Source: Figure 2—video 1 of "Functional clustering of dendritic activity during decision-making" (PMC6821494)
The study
The authors image calcium in pyramidal neurons of the anterior lateral motor cortex of head-fixed mice doing a tactile task. A pole is presented to the whiskers (sample), withdrawn, and after a delay and a sound cue the mouse licks left or right (response). A custom two-photon microscope scans small fields in 3D, covering soma, dendrite and spines.

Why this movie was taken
It is the example recording from one layer 2/3 neuron expressing GCaMP6f (Syt17-Cre x Ai93 line; fluorescence rises with calcium). Top: motion-corrected activity (arbitrary units, blue-to-yellow colour scale) in the imaged fields, with soma, one spine (circle) and one dendrite segment (magenta arrow) labelled. Bottom: ΔF/F of soma (white), spine (yellow in the frames; caption says green) and dendrite (magenta), with task epochs marked (ITI probably means inter-trial interval). About 14–15 images per second; printed clock 0.00–11.09 s. Scale bar 20 µm.

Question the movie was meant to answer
When and where does calcium change in the soma, dendrites and spine, and how do their signals compare over time?

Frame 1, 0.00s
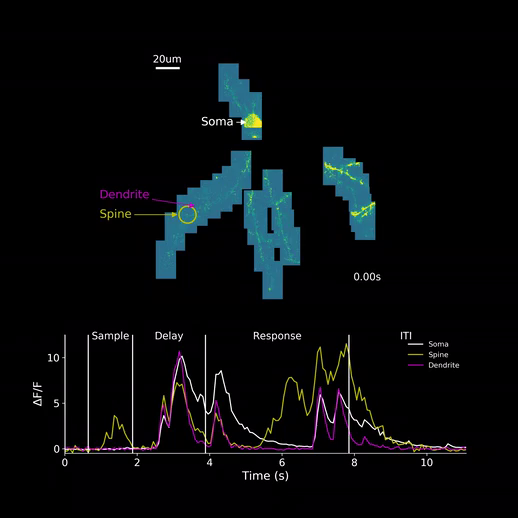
This is one layer 2/3 pyramidal neuron in the anterior lateral motor cortex, a region that in other work helps plan and drive directional licking (PMC10620095). Its spines receive most of its excitatory synapses. Glutamate released there can admit calcium through NMDA receptors, and the thin spine neck helps keep that calcium local. When the soma fires, action potentials can travel back into the dendrites and open voltage-gated calcium channels, so soma, shaft and spine can rise together. GCaMP6f reports both kinds of event, smoothed over some hundreds of milliseconds. Comparing one spine with its nearby dendrite and the soma therefore tests whether calcium is local or shared across the cell during touch, delay and licking.

At this moment, before the sample epoch, the neuron is quiet at all three measured sites: the soma, spine and dendrite traces all start near zero ΔF/F, although the plot already displays the whole trial. The soma still looks bright, which probably reflects its large, indicator-filled volume, and most dendrites are faint. In the separate field, two sets of bright processes cross obliquely over a much fainter branch that runs along the field. Their different course and brightness suggest they may belong to another, active neuron, but without a trace one frame cannot tell activity from resting indicator.

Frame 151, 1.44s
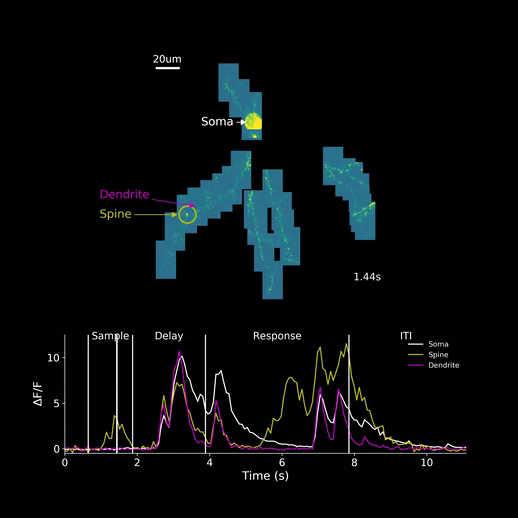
The circled spine is now active on its own, while its parent cell stays quiet. Its calcium starts climbing about 0.35 s into the sample epoch, first to a ΔF/F of about 1.8 near 1.15 s and then to about 3.6 near 1.4 s, and the spine head now stands out as a bright point. The nearby dendrite and the soma stay at zero, which argues against a back-propagating spike. Instead, glutamate release onto this spine probably opened its NMDA receptors, and the spine neck kept the calcium from spreading. The stepped rise suggests repeated release. The timing fits input related to the pole, but one trial cannot show that.

The oblique processes in the separate field fade within about 0.4 s of the start, flash near 0.8 s, flash more strongly near 1.15 s and are fading again by 1.44 s. Fast rises followed by slower falls are what calcium transients look like, so their brightness at the start was activity too. The fainter branch they cross does not change, and neither does the soma, so they probably belong to another neuron. Their second flash coincides with the spine's first step, but the spine ignored their first, so nothing links the two.

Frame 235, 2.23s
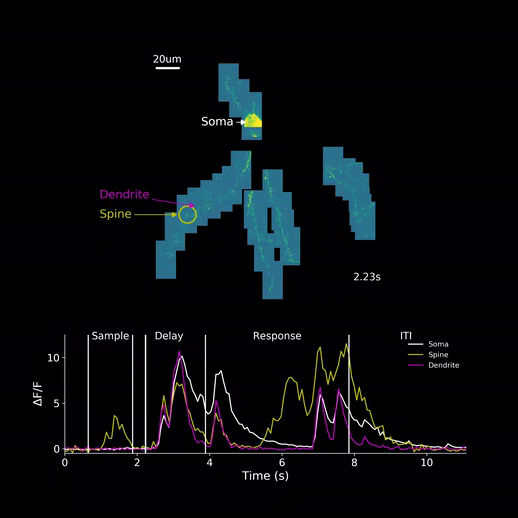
The circled spine's local calcium event ends, and the neuron enters the delay quiet at all three measured sites. After its peak near 1.4 s the spine falls, pauses or rebounds slightly near 1.6 s, and is almost back to baseline by about 1.85 s, when the sample epoch ends. Pumps and exchangers in the spine membrane, uptake into any internal stores, and some diffusion through the neck probably clear the calcium. Since GCaMP6f itself decays over hundreds of milliseconds, most influx had probably stopped before the epoch ended, so this input looks like a brief burst during the sample rather than drive sustained throughout it.

Throughout this decay the dendrite and soma stay at zero. The spine's input alone therefore did not produce a detectable somatic response; a small voltage change could have gone unseen. The oblique processes in the separate field finish fading within a few hundred milliseconds and stay dark, as after a calcium transient in another neuron, while the fainter branch they cross stays unchanged. About 0.35 s into the delay, none of the three sites yet shows clear delay activity.

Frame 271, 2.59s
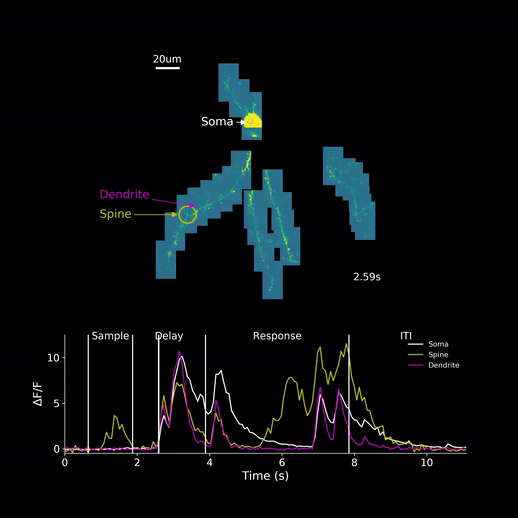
The neuron has probably begun to fire, and calcium is now rising across its dendrites instead of in one spine. Until about 2.5 s the soma and shaft stay at baseline. Then, about 0.7 s into the delay and within one or two samples, the soma, the dendrite leaving it, the parent dendrite on both sides of the circled spine and the branches in the two central fields all brighten, while all three traces leave zero.

Action potentials back-propagating and opening voltage-gated calcium channels would explain such a widespread, near-simultaneous rise. Spikes spread within milliseconds, so samples about 70 ms apart cannot show whether the event began in soma or dendrite. The spine's small bump near 2.45 s is too close to noise to call a trigger, and the spine may now be reporting the spikes, its own input or both.

In the separate field, the oblique processes that flashed during the sample stay dark while this cell becomes active, which supports another neuron as their source. The branch running along that field has so far risen only slightly, so one sample cannot yet say which cell it belongs to.

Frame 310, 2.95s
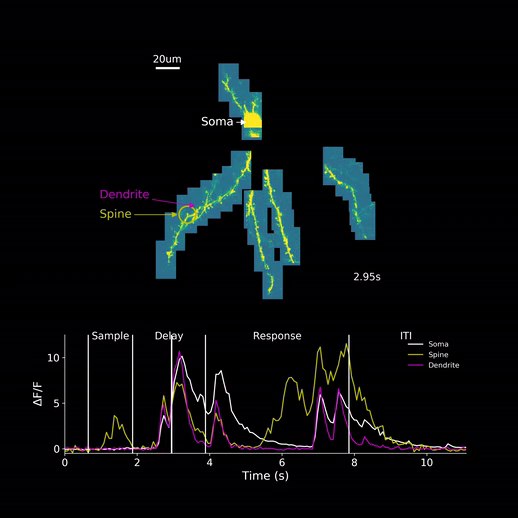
The neuron probably fires two closely spaced groups of spikes, each sending calcium through its dendritic tree. Soma, shaft and spine peak together near 2.74 s, at ΔF/F of about 3.6, 4.7 and 5.8, dip by about 2.88 s, then rise steeply again by 2.95 s. Dendrites in every field brighten, dim and brighten with them, including the fine end of a central branch, as expected if back-propagating spikes reach far into the tree.

Shaft and spine lose about half their signal during the dip, and the soma only about a third. Small compartments have more membrane per volume, so pumps probably clear them faster. The spine's higher first peak could include synaptic input, but its dim baseline can also inflate ΔF/F.

The long branch in the separate field now rises, dips and rises with the soma, so it most probably belongs to this cell. The oblique processes that cross it stay dark through both spike groups, so they are not part of this cell's spiking tree.

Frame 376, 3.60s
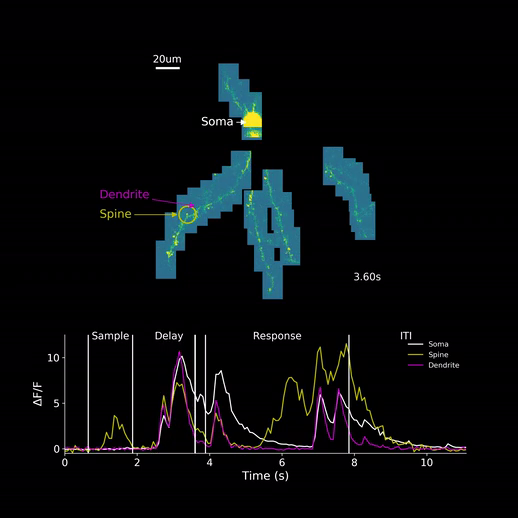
The neuron's second, larger spike group has probably ended, and calcium is clearing at different rates across the cell. The shaft peaks near 3.17 s at ΔF/F of about 10.7, with the soma following one sample later at about 10. By 3.60 s the shaft has dropped to about a tenth of its peak while the soma keeps over half. Continued strong firing should have kept the shaft up too, so the soma's tail probably reflects slow clearance from a large volume.

The spine stays below the shaft at this peak (about 7), although it exceeded it at the first. A fixed dim baseline cannot explain that reversal, so inflated ΔF/F is not enough. Added synaptic input during the first peak is possible, as is stronger summation in the shaft: in cortical slices, calcium builds up during spike trains in dendrites more than in their spines (PMC2034355).

The spine now stands above the shaft again, near 2, and puncta farther out on its branch keep most of their brightness while the shaft between them has lost about two thirds. These are probably spines. In the same slice work spines clear calcium about twice as fast as dendrites, so ongoing local input is more likely than slow clearance, though neither was measured.

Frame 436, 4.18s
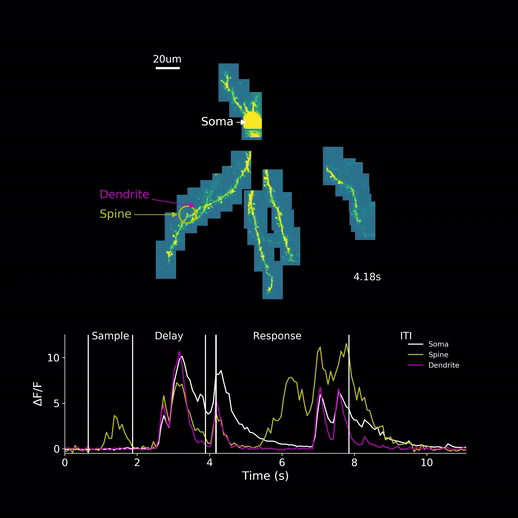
The neuron probably fires a new group of spikes just after the response epoch opens, and calcium again rises through its whole dendritic tree. All three sites reach their low point around 3.96–4.03 s, then rise together by 4.18 s, the shaft from about 0.3 to 5 and the soma from 4 to 8. This begins roughly 0.15–0.2 s after the epoch starts, so the firing could relate to the cue or lick initiation, but no licks are shown.

The spine reaches only about 4, below the shaft. Here the shaft is about as active as at 2.74 s, when the spine exceeded it. Stronger summation in the shaft therefore cannot explain the whole reversal, and added synaptic input at that first peak becomes more likely.

Before this, the distal puncta dimmed only partly: at the low point they still held more than half of their brightness, while the shaft beside them had lost nearly all of it. That long separation fits calcium kept up in those spines by local input, or unusually slow clearance. A small somatic rebound near 3.74 s, with the shaft's decline pausing, suggests a few late spikes, so clearance alone did not shape the soma's tail.

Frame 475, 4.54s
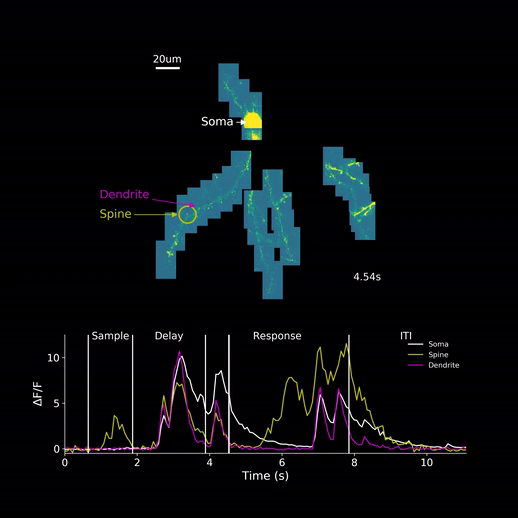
The neuron's early response firing was brief, and its dendrites are already clearing calcium while the soma lags. The shaft peaks near 4.18–4.20 s at ΔF/F of about 5 and falls to roughly 1 by 4.54 s. The spine falls with it from about 4, so it shows no clear separate input here. The soma peaks later, near 4.3 s at about 8.6, and still holds about 6, consistent with a large volume that fills and empties slowly; a few late spikes could add to this. The distal puncta on the spine's branch again outlast their shaft.

In the separate field, the long branch dims with the cell, but from about 4.46 s the oblique processes that flashed during the sample light up again across it. They stayed dark through this cell's delay and early response firing, and they rise now as its own shafts fall, so they most probably belong to another neuron. Both sets brighten in the same sample, which suggests one cell or cells firing together. A focus shift is a poor explanation, because the branch they cross keeps fading with the rest of its tree.

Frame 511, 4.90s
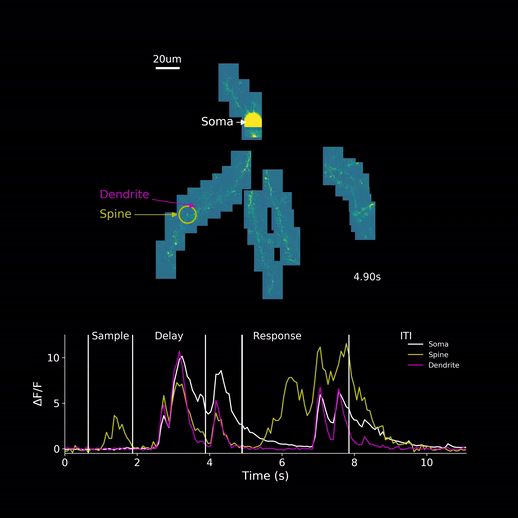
The neuron has probably stopped firing, and its soma is now clearing calcium from the early response burst. Somatic ΔF/F falls without a rebound from about 6 to about 2.7, halving in roughly 0.3 s, while the shaft drops from about 1 to near baseline by about 4.75 s and stays there. A silent shaft beside a still-elevated soma supports the earlier view that the tail reflects slow extrusion and indicator decay rather than new spikes. The circled spine also settles near 0.3–0.4, so it shows no clear input of its own. The distal puncta on its branch still keep about a third of their brightness beside this silent shaft, so their calcium has outlasted it by some hundreds of milliseconds.

In the separate field, the oblique processes stay bright until about 4.68 s, then both sets fall by about half within 0.1–0.15 s and are almost gone by 4.90 s. They fade together, as they rose, and soma and shaft show no matching event. One calcium transient in another neuron explains this well.

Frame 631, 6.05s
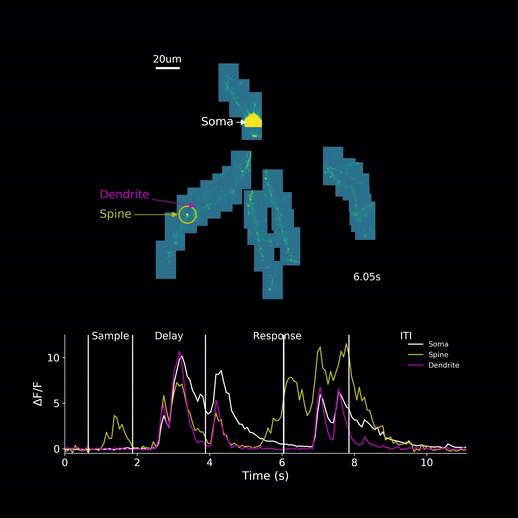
The circled spine is receiving a second local input while the rest of its neuron falls quiet. Its calcium starts rising near 5.3–5.4 s, about 1.4 s into the response epoch, steps to a ΔF/F of about 2, holds near 3 from about 5.75 s, then climbs to nearly 6 by 6.05 s, already above its sample-epoch peak. The neighbouring shaft stays at zero and the soma decays smoothly to about 0.5, so back-propagating spikes cannot explain it. Repeated glutamate release opening NMDA receptors probably does: the plateau implies continuing influx, because pumps would otherwise lower the signal.

The same spine has now been active alone in both sample and response, so a link to the pole alone looks too narrow; its input could also carry movement or other signals.

The distal puncta on the same branch fade to near rest by about 5.2 s and stay there as the circled spine climbs. This input is therefore not shared by those neighbours, some 25–35 µm farther out. The oblique processes in the separate field have also gone dark.

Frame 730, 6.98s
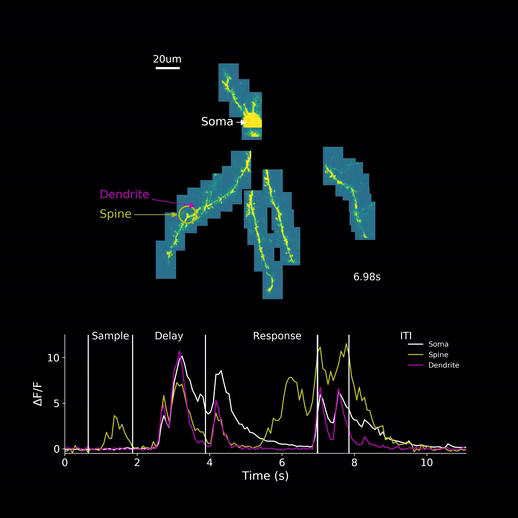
The circled spine's local input peaks and wanes, then begins again just before the whole neuron probably fires. With shaft and soma near baseline, spine ΔF/F reaches about 7.8 at 6.2–6.3 s, then falls with one rebound to about 3.7 near 6.7 s. Even this largest isolated event evokes no detectable spiking. The spine climbs again to about 5 by 6.84 s, while the other two sites stay flat. Soma and shaft then rise within one or two samples, and every field's main branches light up to fine tips, as expected for back-propagating spikes.

The spine's lead fits shared or coincident input, but does not show that this synapse triggered firing. At 6.98 s the spine is near 10 and the shaft near 5. In the early response burst a similar shaft signal came with only about 4 in the spine, so local calcium plus spike calcium roughly accounts for the total, without requiring strong amplification. The separate field's main branch again follows the soma, strengthening its assignment to this cell.

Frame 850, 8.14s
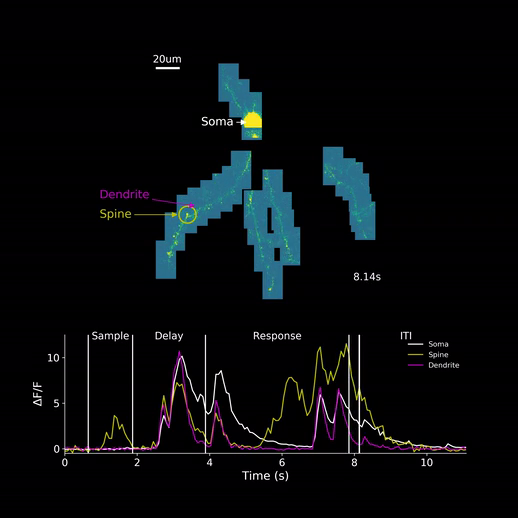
The neuron probably fires two groups of spikes late in the response epoch while the circled spine keeps receiving its own input. Soma and shaft peak together near 7.05 s, at ΔF/F of about 6 and 6.7, and again near 7.6 s, with main branches in every field brightening both times. Between the peaks the shaft loses about 85% of its signal, but the spine only about a third (11 to 7). In the delay-epoch dip this spine fell by half along with the shaft, so slow clearance is a poor explanation and continuing glutamate-driven influx a better one.

The spine then peaks near 7.8 s at about 11.5, some 0.2 s after the shaft, which is already falling. Its excess over the shaft has grown, so stronger input, or spike depolarization relieving magnesium block of its NMDA receptors, is possible.

By 8.14 s the shaft is near 0.5, the soma near 2.7 and the spine still about 6.5. Distal puncta on its branch and the punctum near the central branch's end also outlast their shafts, suggesting other spines with local calcium.

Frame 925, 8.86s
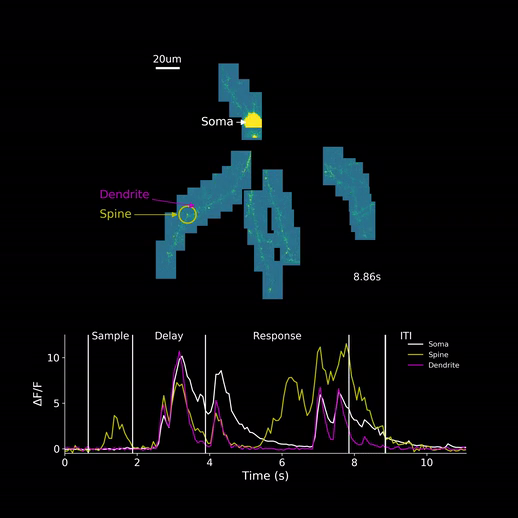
The neuron probably fires one last, small group of spikes early in the inter-trial interval, and then the circled spine's input dies away. Near 8.28 s the shaft rises from about 0.5 to 1.3 and the soma from about 2.6 to 3.2, while branches in the central fields and along the spine's own dendrite briefly brighten. That shared rise fits a few back-propagating spikes better than input confined to one branch.

The spine barely rebounds and keeps falling, from about 6.5 to 1.3 by 8.86 s. About 0.4 s after its 7.8 s peak it still held nearly half its signal, whereas after the large delay peak it kept under a third over the same time. Glutamate-driven influx therefore probably tapered off over several hundred milliseconds instead of stopping at once.

By 8.86 s the shaft is near baseline and the soma is down to about 1.2. Distal puncta and the punctum near the central branch's end also fade, so calcium influx at other putative spines is probably waning too.

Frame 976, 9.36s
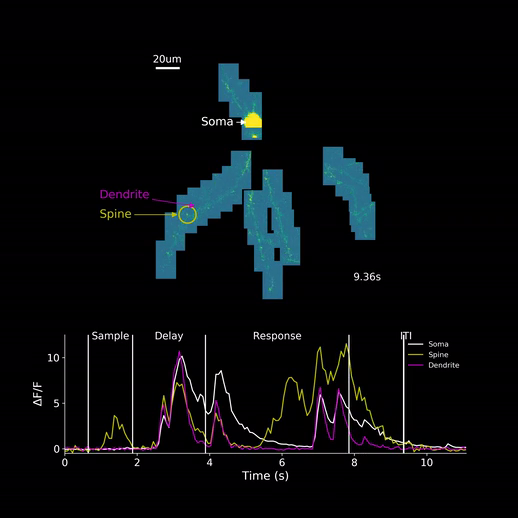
The neuron has returned to near rest in the inter-trial interval, with no sign of new firing at any measured site. The soma falls smoothly from about 1.2 to 0.7 ΔF/F and the shaft stays close to zero. The soma took a similar time to pass through these levels after the early response burst, also beside a silent shaft, so the same slow calcium clearance and indicator decay probably account for this tail.

The circled spine declines unevenly from about 1.3 to 0.5–0.6, with wobbles no larger than its noise. Its long response-related input has therefore largely ended, although weak residual glutamate release cannot be separated from leftover calcium.

The distal puncta on its branch sink to near their resting brightness, and the punctum near the central branch's end only flickers around the level it had before the delay firing. The local calcium that outlasted the late firing at these probable spines has therefore largely cleared too.

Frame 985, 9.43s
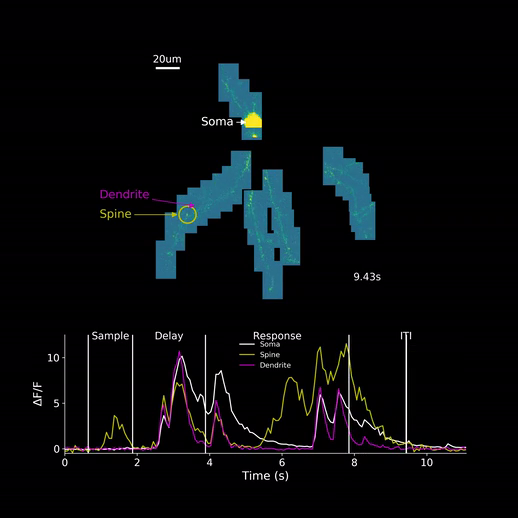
The neuron stays near rest: across this single imaging sample, about 70 ms, no measured site shows a new calcium event. The shaft remains near zero and the soma is still around 0.6–0.7 ΔF/F, as expected if no spikes are being added and the last somatic calcium is slowly being pumped out while GCaMP6f releases what it had bound. The circled spine, near 0.5, changes by no more than its usual sample-to-sample noise, so there is no sign that its input has restarted.

The main branches in all fields and the punctum near the central branch's end also keep roughly the same brightness. So short an interval cannot separate leftover calcium from weak continuing input, but it does argue against a new burst of spikes, which earlier raised soma and shaft within one or two samples.

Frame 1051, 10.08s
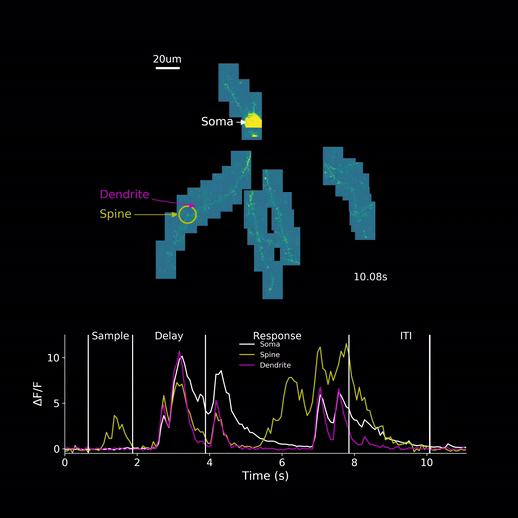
The neuron has settled further into rest: the circled spine's local input appears to be over, and only the soma still holds a small excess of calcium. Spine ΔF/F drops to zero or just below near 9.65 s and then only wobbles around it, about as much as before the trial's first input, and the spine head no longer stands out from its dendrite. The shaft stays near zero, so neither spikes nor synaptic input are evident here.

The soma falls from about 0.7 to 0.3, close to its level just before the late response firing. On the way its trace bumps up for one sample, to about 0.95 near 9.5 s, and then drops to about 0.4 by 9.65 s. The dendritic branches show no clear shared rise with the bump, so slight movement or noise is a better reading than spikes. Apart from it, the decline is what slow extrusion of the last somatic calcium would give.

The distal puncta and the punctum near the central branch's end stay at about resting brightness, so no other probable spine on these branches shows clear input either.

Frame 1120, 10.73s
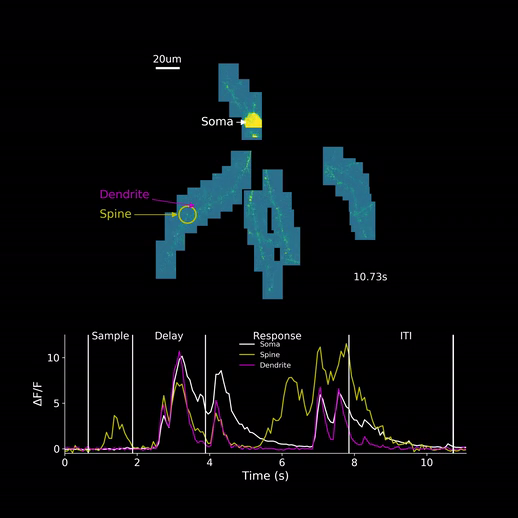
The neuron is almost fully at rest, but it probably fires one spike or a few spikes near 10.6 s. Somatic ΔF/F drifts down to about 0.2, steps up to roughly 0.55, well above the soma's low noise, and is back to about 0.3 by 10.73 s. The main branches in every field brighten faintly with it for about two samples, a larger shared step than at any other time in the neuron's quiet periods. A rise across so many branches is what a weak back-propagating event would give, and slight movement or signal from surrounding processes explains it less well, though not impossibly.

The labelled shaft segment stays near zero. The event may be too small to detect in that short stretch, where GCaMP6f responds weakly to small calcium changes, or the spike may have propagated poorly there.

The circled spine stays at or just below zero, so its input has not restarted and did not accompany this event.

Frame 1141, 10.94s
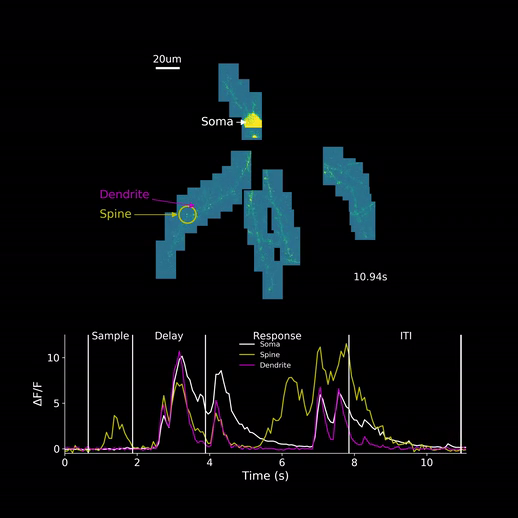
The neuron is back at rest, and the small event near 10.6 s has left nothing behind. Somatic ΔF/F slips from about 0.3 to about 0.2, the lowest since before the delay firing, and the shaft stays near zero. The faint rise in the dendritic branches has also gone within about 0.2 s, as expected after one spike or a few spikes with no further firing. A single slight movement would also be over this quickly, so the fast return does not decide between them.

The circled spine stays at or slightly below zero, with no sign of renewed glutamate-driven calcium entry.

In the separate field, the upper part of this cell's long branch looks somewhat brighter at 10.94 s, with no matching rise in soma or shaft. The change is close to sample-to-sample flicker, so a slight focus shift is as plausible as a local calcium signal. The oblique processes crossing it do not flash.

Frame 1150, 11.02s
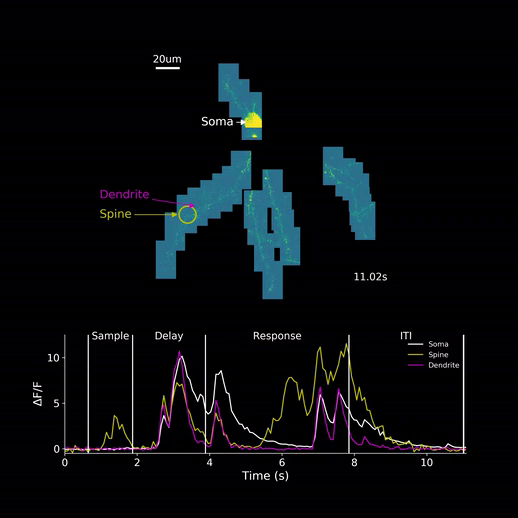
The neuron stays at rest as the recording nears its end. Over this single imaging sample the soma holds at about 0.2 ΔF/F, the shaft stays near zero and the circled spine sits at or just below it, so neither new spikes nor renewed synaptic calcium entry is evident. The upper part of the long branch in the separate field does not brighten further, so its slight change at 10.94 s was probably flicker rather than a local calcium signal.

Shaft and spine are back at baseline and the soma is close to it, so this trial's calcium events have ended. The spine was clearly active alone twice, in the sample and response epochs, with soma and shaft silent, as expected for local synaptic input. Soma, shaft and spine rose together in the delay and again in the response, probably through back-propagating spikes. With one spine and one trial, what drives that input remains open.

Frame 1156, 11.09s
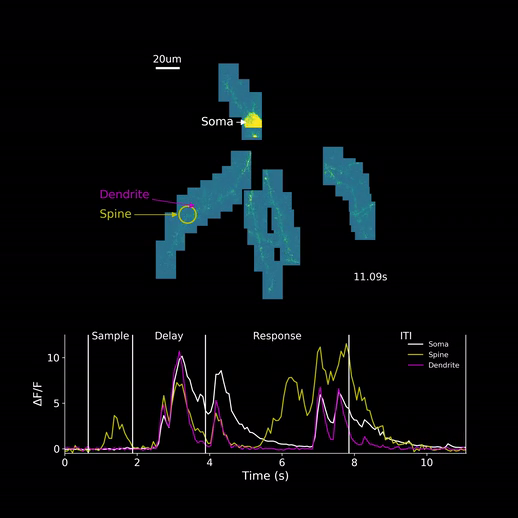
The neuron ends the recording at rest, with no new calcium event in this last imaging sample of about 70 ms. The shaft stays near zero and the circled spine at or just below it, so neither back-propagating spikes nor renewed glutamate-driven entry is evident. Slight brightness differences along the proximal part of one central branch are no larger than flicker between samples and have no counterpart in the soma.

The soma still sits at about 0.2 ΔF/F, slightly above its level before the sample epoch. This remainder probably reflects the last slow extrusion of calcium from the large cell body, although a small baseline drift would look the same. The spine, whose calcium was the highest of the three sites late in the response, shows no such remainder, which fits faster clearance from a tiny compartment once its input stops.

